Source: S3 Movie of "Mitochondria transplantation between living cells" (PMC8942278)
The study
The authors use FluidFM, an atomic force microscope whose cantilever is hollow, to enter single living cultured cells and apply suction or pressure through a tiny opening at the tip, under a spinning disk confocal microscope. They test which organelles can be handled this way.

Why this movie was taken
It gives the cell-wide view of a trial with a small-aperture probe in one COS7 cell (kidney cell line). The methods give a pyramidal tip with a 0.5 µm² opening, about -20 mbar, at 37 °C. The cell stably expresses su9-BFP (mitochondrial matrix) and Sec61-GFP (endoplasmic reticulum, ER). Left panel: mitochondria, in white. Middle: ER, in white. Right: merge, mitochondria red and ER cyan. The magenta arrowhead marks the probe site. The printed clock runs from 0.00 to 11.28 min over 95 frames (about 7 s apart if evenly spaced). Scale bars 10 µm. The moment suction starts is not stated.

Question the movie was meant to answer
While the probe is in the cell and suction is applied, what, if anything, happens to the ER and to the mitochondria, near the tip and across the cell?

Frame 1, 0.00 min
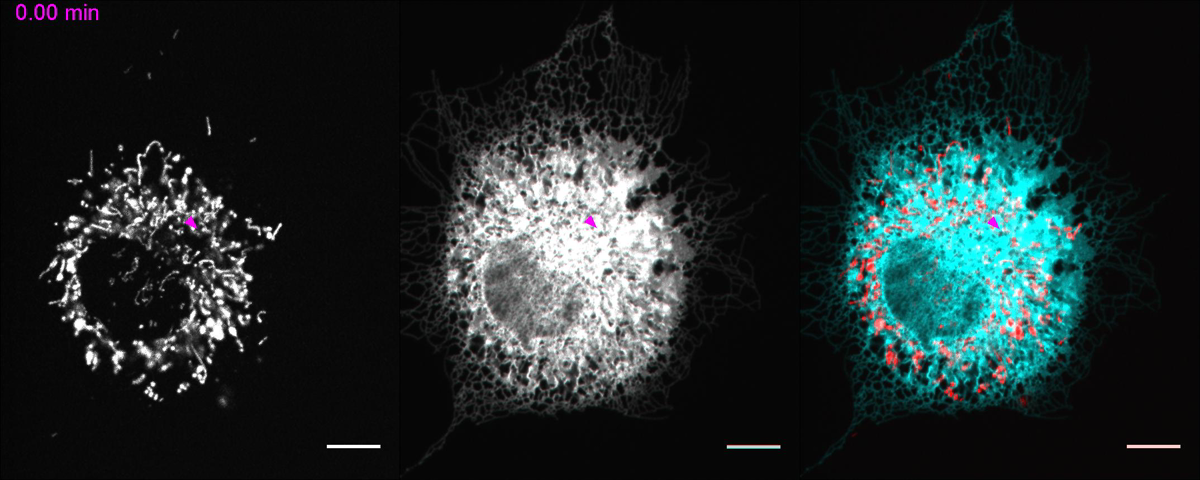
This COS7 cell keeps its ER as one continuous membrane system. Dense, sheet-rich ER surrounds the nucleus and gives way to a thin peripheral web of Sec61-GFP tubules joined at three-way junctions. In mammalian cells, microtubules and their motors spread this web, while reticulons and atlastins curve and fuse the tubules. The mitochondria are separate compartments that ride microtubules, divide and fuse, and are tethered to the ER at contact sites, where many divisions occur.

The experiment asks how these coupled organelles respond to a local pull. If round, the opening would be about 0.8 µm across, wide enough for ER tubules and for a mitochondrion end-on. Pulled ER might flow or tear, while mitochondria might be drawn in, stretched or split.

At the first time point the ER looks intact: the peripheral polygons are closed, and the marked site beside the nucleus lies in dense ER with no hole or converging strands. The su9-BFP matrix signal shows mitochondria crowded around the nucleus as short rods and rounded bodies, with some longer threads and a few outliers. This partly fragmented population is the baseline, so short mitochondria later cannot by themselves be blamed on suction. Whether suction has begun cannot be told from this frame.

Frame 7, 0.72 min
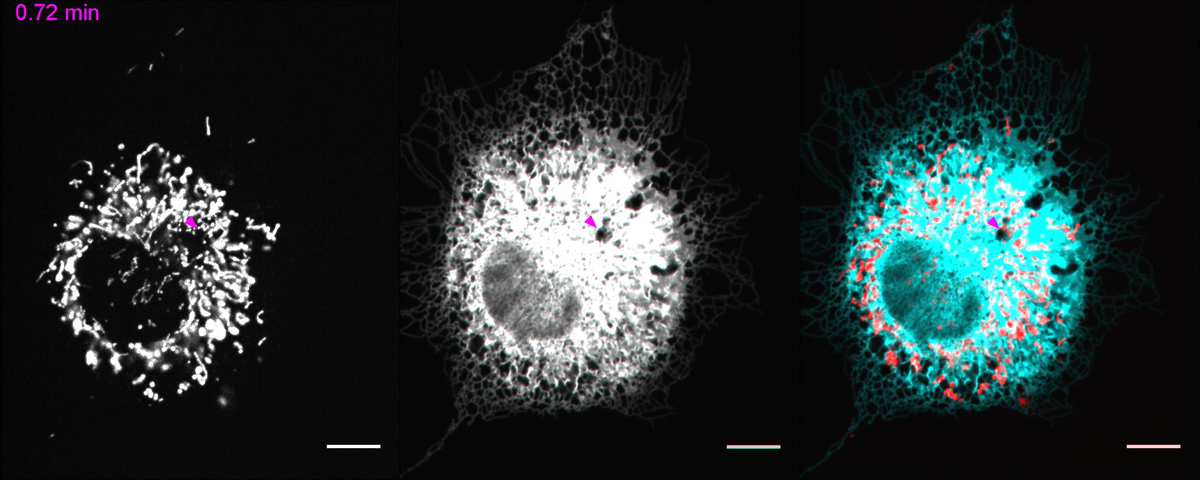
The probe has probably just pushed into the perinuclear cytoplasm and displaced the organelles there. Beside the arrowhead, small gaps at 0.12 min become a clear Sec61-GFP-poor hole by 0.24 min, about 1.8 µm across, which settles near 2.2 µm and then holds through 0.72 min. As it opens, ER and mitochondria 4–8 µm away shift outward around the tip by about 0.2 µm, then stop. Outward movement within seconds suits a solid pyramid occupying space, since the tip is wider above its aperture, and is the opposite of what suction would do. Some ER may also be sucked away, but no tubules are drawn toward the hole. The hole alone cannot separate penetration from deep indentation of the plasma membrane.

The disturbance stays local: the peripheral polygons remain connected, and gaps near the cell's far flank resemble openings already present at baseline. Mitochondria show no clear stretching, convergence on the tip or wave of division. Their su9-BFP signal jumps about 1.75-fold between 0.60 and 0.72 min, by the same factor in every part of the cell and without a change of shape. That is an illumination or display change, not swelling, although the mitochondria look fatter from here on. The smaller Sec61-GFP rises are also cell-wide and probably have the same kind of cause, not new ER.

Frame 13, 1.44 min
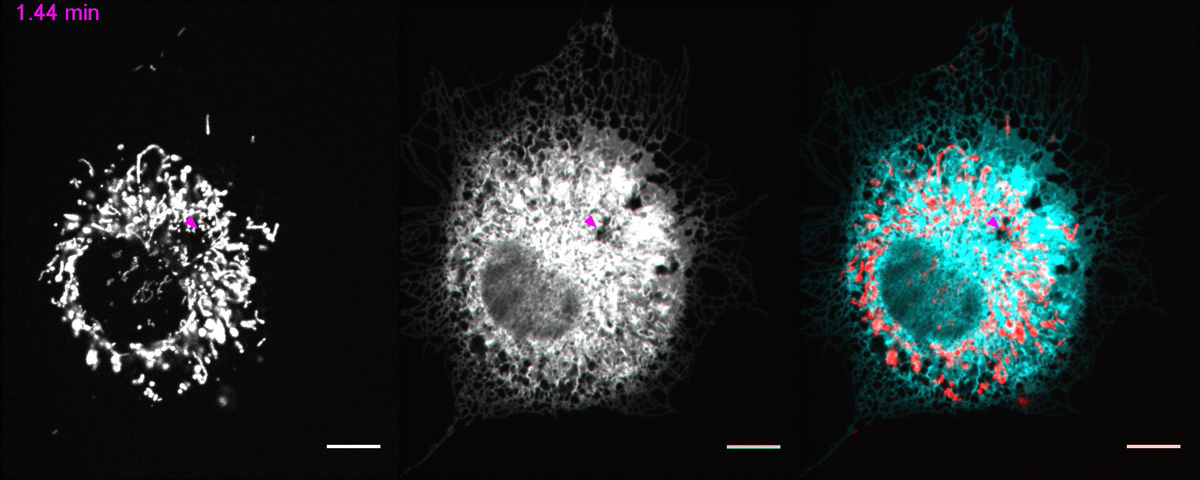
The ER still accommodates the probe without visibly flowing into it, and at the end of this interval it begins to come back. The Sec61-GFP-poor hole stays about 2.2 µm across until 1.32 min. By 1.44 min its edge is more ragged and its core is lighter, even though dense ER dims across much of the cell in the same frame, so some ER is reappearing in the hole. The dimmer collar around it keeps the same width and relative brightness, which gives no sign of ER thinning outward under suction. A small lift of the tip or a slight focal shift could each start this.

Elsewhere, smooth, sheet-like ER spreads at the border between the dense ER and the peripheral web, toward the far apex, from roughly 23 to 31 µm². The web itself remains connected, arguing against tension large enough to rearrange the whole network. Mitochondria largely keep their positions and shapes, with no clear stretching, division or movement into the tip. Although ER and mitochondria are commonly tethered, any pull on the ER here is too weak or too local to visibly displace its neighbours.

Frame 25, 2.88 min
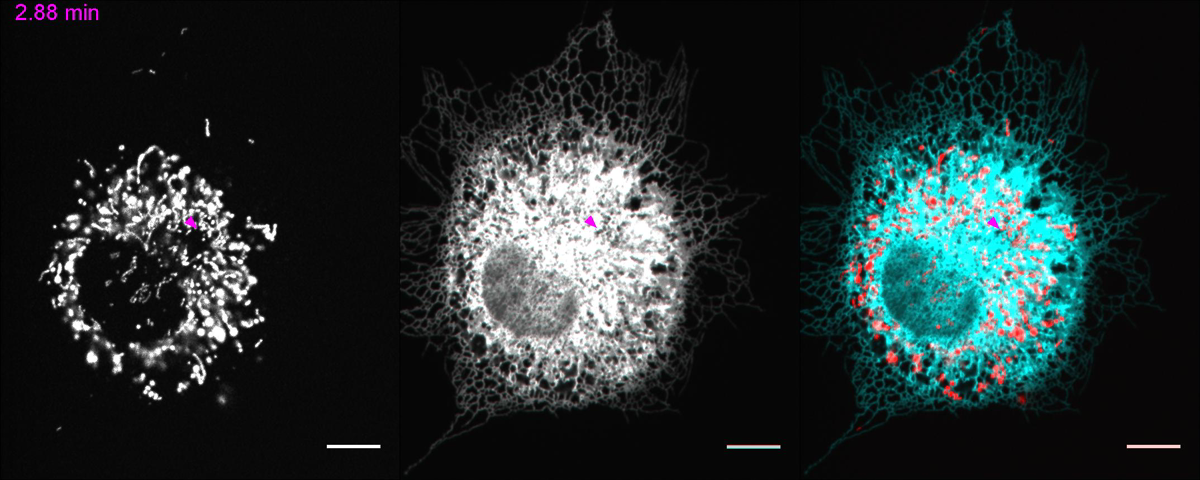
Three changes begin together: the ER reoccupies the probe site, its smooth sheets break up, and mitochondria change shape across the cell. The Sec61-GFP-poor hole shrinks by 1.68 min and has largely filled with fine ER mesh by 1.92 min. ER probably moved back as the tip lifted or shifted, though a focal change could contribute. By 2.88 min one small spot beside the tip is dimming again. Smooth ER toward the far apex falls from about 31 to 12 µm² by 2.16 min and 7 µm² by 2.88 min, giving way to open polygons. The peripheral tubules remain connected, with no visible stream toward the arrowhead.

Mitochondria shorten and round from about 1.7 min, and most of the change is done by about 2.6 min. Their apparent connected length falls by roughly 30%, including in mitochondria far from the probe. They do not converge on the tip, so direct pulling is a poor explanation. A spreading signal fits better, perhaps calcium entering through a damaged plasma membrane. In a U2OS cell of the same study whose membrane was disrupted with a probe, mitochondrial calcium rose first at the tip and mitochondria beaded cell-wide within about a minute, but calcium is not measured here. The matrix marker cannot distinguish completed division from pearling, in which beads remain joined by thin necks.

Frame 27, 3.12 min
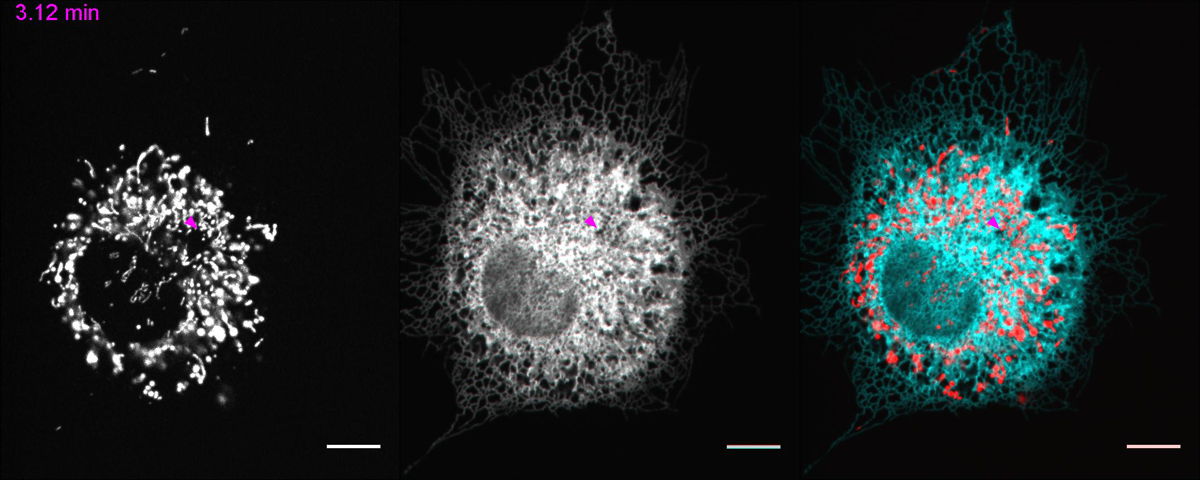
The organelles mostly hold their new state. The mitochondria that shortened and rounded remain beads and short pieces, with no clear further division, recovery or movement toward the tip, so the shape change has slowed, at least for these 14 s. They keep a bright su9-BFP signal, which argues against widespread rupture and loss of matrix. A few longer threads beside the nucleus and an isolated rod in the thin periphery stay elongated, so the response is widespread but not uniform.

Sec61-GFP dims in two steps over the dense ER, the nuclear region and the peripheral tubules alike, while the mesh stays sharp and its polygons keep their layout. An illumination or display change is the likeliest cause, though quenching of GFP by cytosolic acidification cannot be excluded. One change is local: the small ER-poor spot beside the arrowhead darkens by about 30% beyond the cell-wide dimming. No tubules are dragged inward, so this may be the tip pressing in again or the first local loss of ER.

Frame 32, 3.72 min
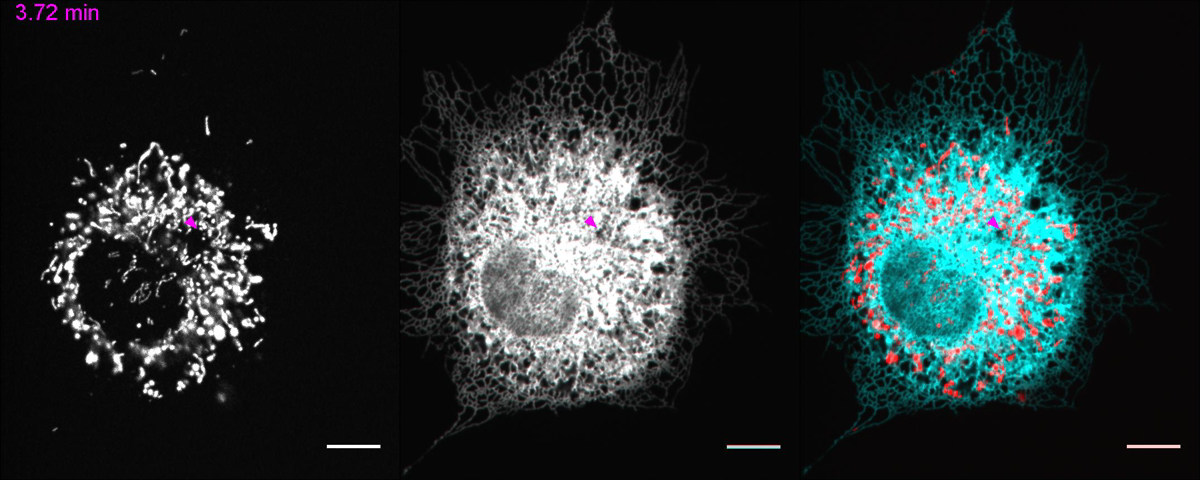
The cell is mostly holding steady, with one local change at the probe. Beside the arrowhead, the small dark spot in the ER mesh broadens from about 0.9 to 1.2 µm within a mottled, Sec61-GFP-poor patch. It is still present at 3.72 min, when the ER around it is much brighter. The tip may be pressing in again or beginning to thin the ER, but no tubules converge there, and a slight focal drift could also expose such gaps. On the flank beyond the probe, smooth sheet-like ER continues to break into mesh, so the remodelling there is not tied to the tip itself.

Sec61-GFP brightens in a single step between 3.60 and 3.72 min, over dense ER, the nuclear region and the periphery alike. New ER cannot be made in 7 s, and so abrupt a return makes the earlier acidification idea unlikely; illumination or display remains the better explanation.

Mitochondria stay mostly as beads and short rods, with a few threads persisting. The rounding neither reverses nor clearly advances, so whatever triggered it has left a lasting change in shape, and still no mitochondrion visibly moves toward the tip.

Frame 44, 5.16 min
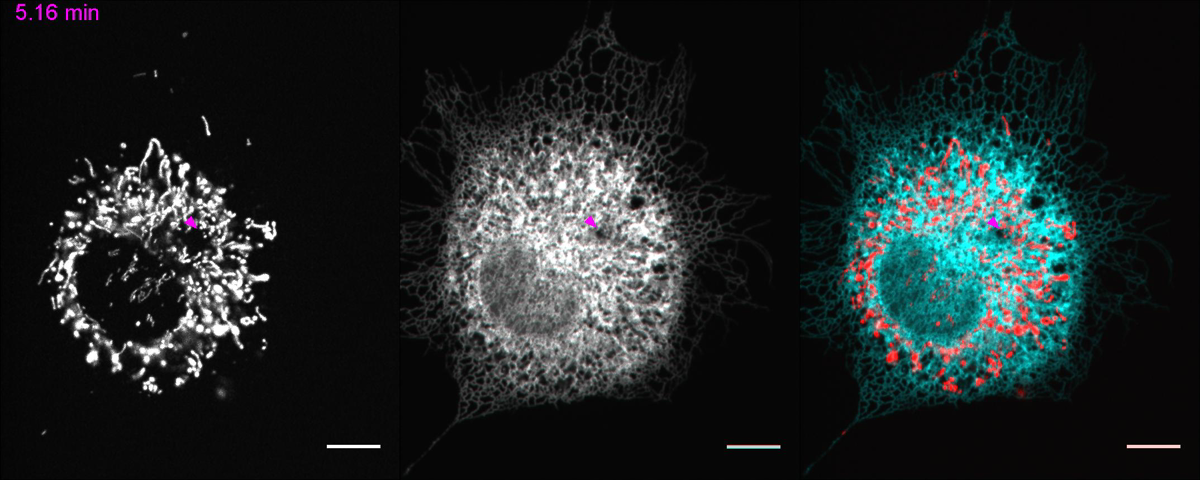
The ER responds locally and slowly at the probe while the whole cell begins to remodel. The mottled patch beside the arrowhead grows to a Sec61-GFP-poor spot about 1.7 µm across by 4.3 min, then keeps that size while its core darkens through 5.16 min. It stays darker than its neighbours as Sec61-GFP brightness steps up and down cell-wide, which strengthens the case for a real local effect. The tip is probably pressing in again or gradually thinning the ER by suction. The blurred mesh also suits ER being pushed out of the focal plane, and no tubules stream inward.

Far from the tip, nearly all the remaining smooth ER on the flank becomes perforated mesh, and the margin beyond the nucleus draws inward by about 0.5 µm, probably as the cell contracts. The peripheral web stays connected; near its far apex a polygon enlarges, probably through ordinary tubule remodelling.

Mitochondria are partly regaining length: more slender rods and threads appear above the nucleus, although many beads remain. This tempers the earlier “lasting” reading. Relaxing pearls that never fully divided could explain it, as could fusion or a slight focal change. None visibly enters the tip.

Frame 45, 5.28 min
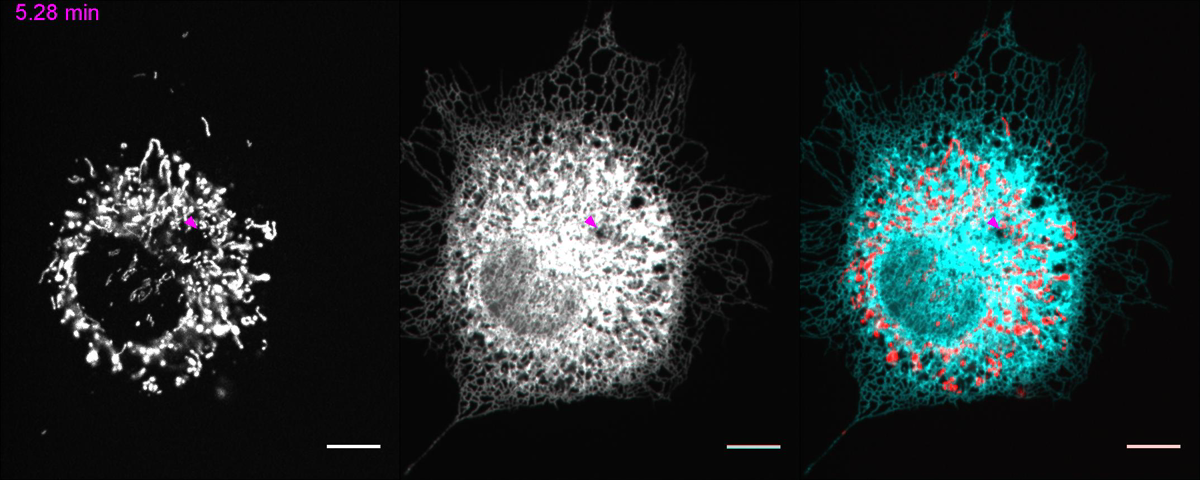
The cell is essentially holding its state over these 7 s. The ER keeps its small Sec61-GFP-poor patch just beyond the arrowhead, with the same dim, mottled surround and about the same extent. Whatever maintains it, whether the tip pressing in or slow thinning by suction, neither enlarges it nor visibly draws tubules toward it here. Fine strands still cross part of the patch, so the ER is reduced or pushed out of the focal plane there rather than cleanly removed.

Sec61-GFP steps up again over dense ER, nuclear region and periphery together, while the polygons keep their layout. This is another illumination or display change, not ER growth, and near-saturation of the dense ER could now hide modest thinning there.

Mitochondria keep their mixture of beads, rods and threads in nearly the same places. The partial regain of length does not visibly advance, and none is stretched toward or drawn into the tip.

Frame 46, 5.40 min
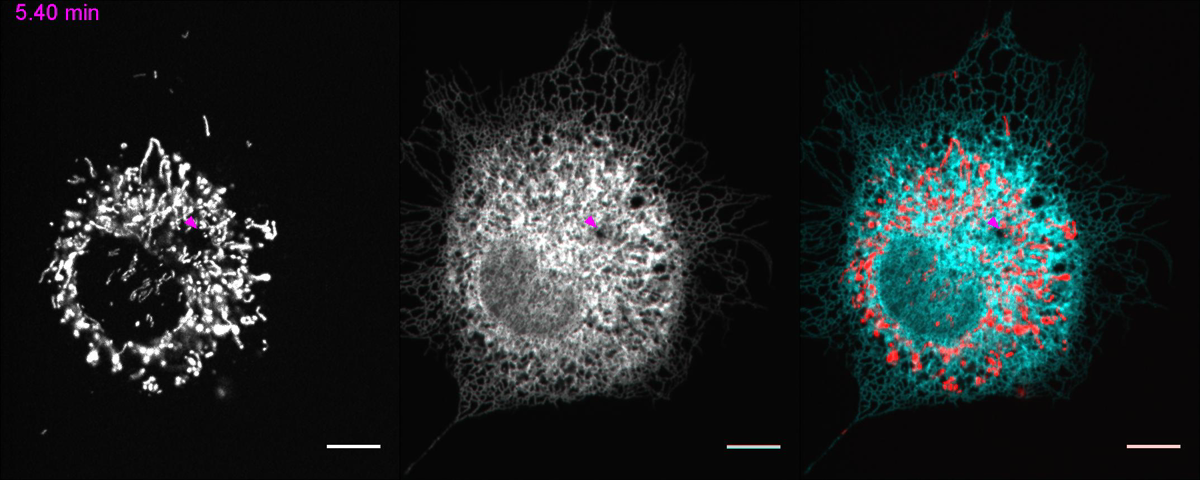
The cell again changes little over these 7 s, and the lower Sec61-GFP level gives a better look at the dense ER that near-saturation had hidden. The ER around the probe is still a fine, continuous mesh, with no wider thinned zone between the tip and the nucleus. The Sec61-GFP-poor patch just beyond the arrowhead keeps about the same size, with a darkest point beside the tip and a hazy surround. A steady, confined patch suits a tip holding ER aside or below the focal plane, or suction balanced by ER moving back in; no strands visibly converge to show such a flow.

Sec61-GFP falls over dense ER, nuclear region and periphery together while the polygons keep their layout, so this is the reverse of the last illumination or display step, not loss of ER. Mitochondria stay as mixed beads, rods and threads in nearly the same places, and none is visibly pulled toward the tip.

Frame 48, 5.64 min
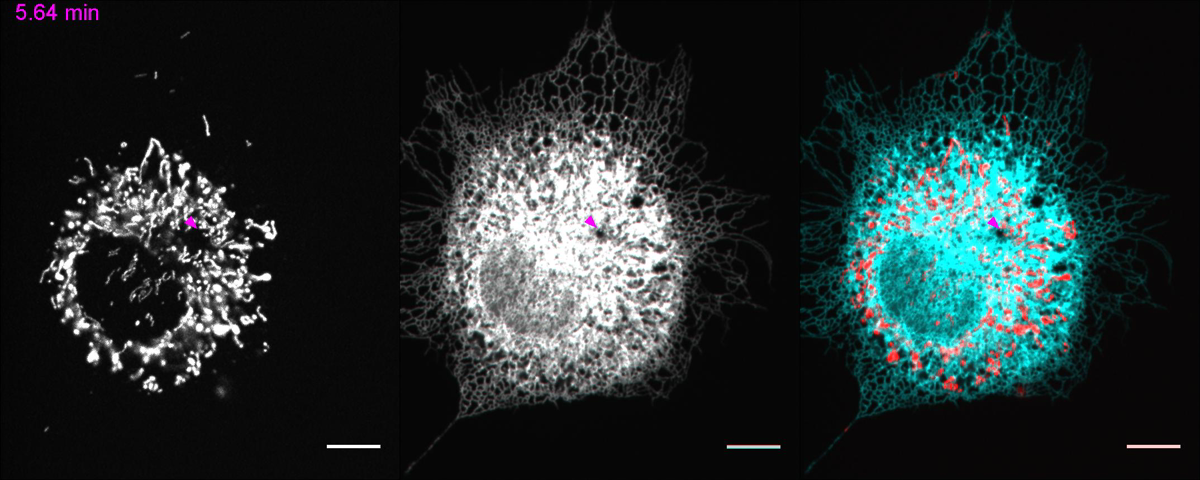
The cell holds its state for another 14 s, and the ER defect at the probe stays confined. Just beyond the arrowhead, the Sec61-GFP-poor spot keeps a core roughly 1–1.5 µm across. That core stays dark while the surrounding ER brightens, so very little ER membrane lies there in the focal plane. The hazy surround looks narrower by 5.64 min, but near-saturation of the dense ER could hide partial thinning, so this is not good evidence that ER has moved back in. No strands converge on the spot, and it still cannot be decided whether the tip is holding ER aside or suction is removing it only as fast as it is replaced.

Sec61-GFP rises in two steps across dense ER, nuclear region and peripheral web with the network layout unchanged, again pointing to illumination or display rather than new membrane. Mitochondria keep their mixture of beads, rods and threads, with no visible stretching, entry into the tip or further recovery of length.

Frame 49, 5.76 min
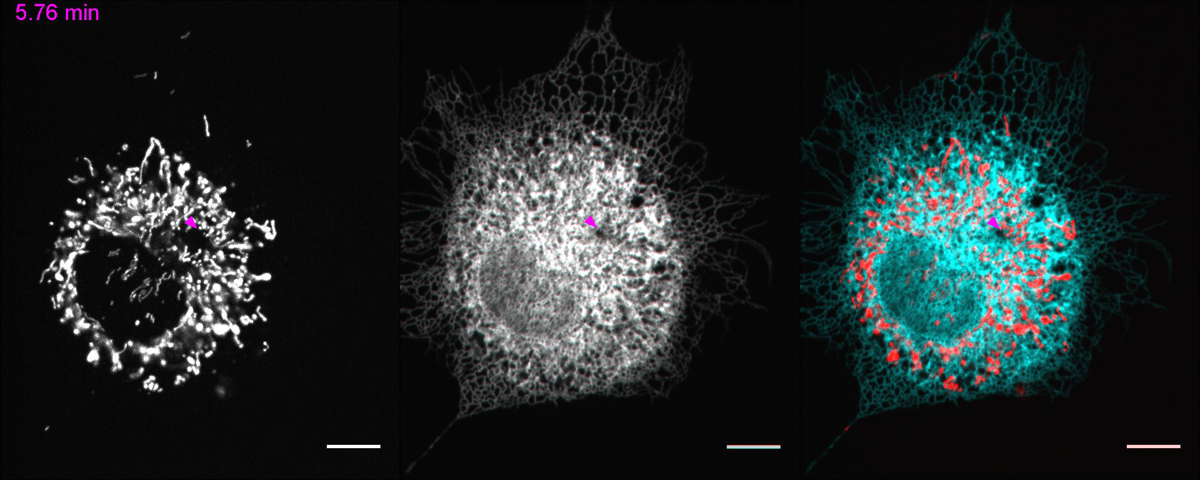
The cell is mostly holding its state over these 7 s, but the ER defect at the probe eases slightly. Its dark core lightens by about a third relative to the rest of the cell, so a little membrane has come back into the focal plane there or the tip has shifted. As Sec61-GFP steps down across dense ER, nuclear region and periphery together, with the polygons unchanged, the hazy, thinner-looking surround of the core shows again, mainly on the side away from the nucleus. The narrowing noted at 5.64 min was therefore probably near-saturation masking partly depleted or out-of-focus ER, not ER moving back into that surround.

Beyond that collar the ER remains a continuous fine mesh right up to the nucleus, with no strands drawn out toward the tip. Any ER loss is thus still confined to a few micrometres, and the frames still fit either a tip pressing ER aside or slow suction partly offset by resupply through the network.

Mitochondria keep their mixture of beads, rods and threads in nearly the same places, and none is stretched toward the tip or visibly enters it.

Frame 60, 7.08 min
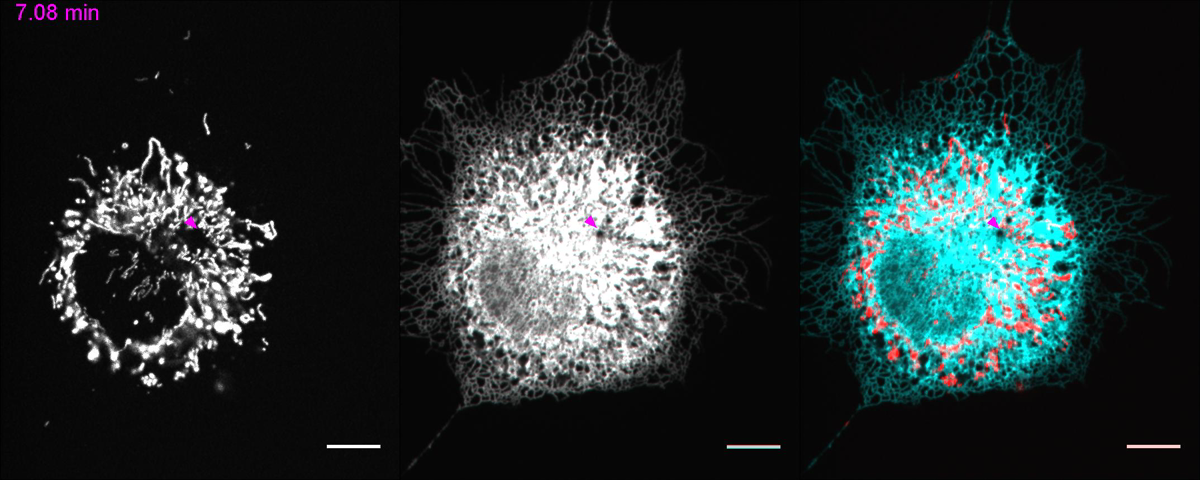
The ER defect at the probe narrows while the surrounding ER becomes more radially arranged. The dark core is partly refilled until about 6.0 min. From about 6.24 min the hazy Sec61-GFP-poor patch becomes a smaller, sharper dark point at the arrowhead, about 1.4 µm across, mainly because the ER bordering it brightens. On the side away from the nucleus, strands and the slots between them look increasingly like spokes. They converge better on a point several micrometres nearer the nucleus than on the tip, and ER within 8 µm of the tip moves inward by no more than about 0.1 µm. This gives little support to suction pulling on the network; microtubules radiating from a perinuclear centrosome could organise such spokes.

Many mitochondria on that side and above the nucleus look more slender and radially oriented, probably because they lie in the same slots or are tethered to that ER; none visibly enters the tip. The peripheral web stays connected, but the margin beyond the nucleus retracts by roughly another 0.6 µm, so the cell is still contracting. By 7.08 min the ER between tip and nucleus is brightest, but near-saturation prevents a firm reading of gathered membrane.

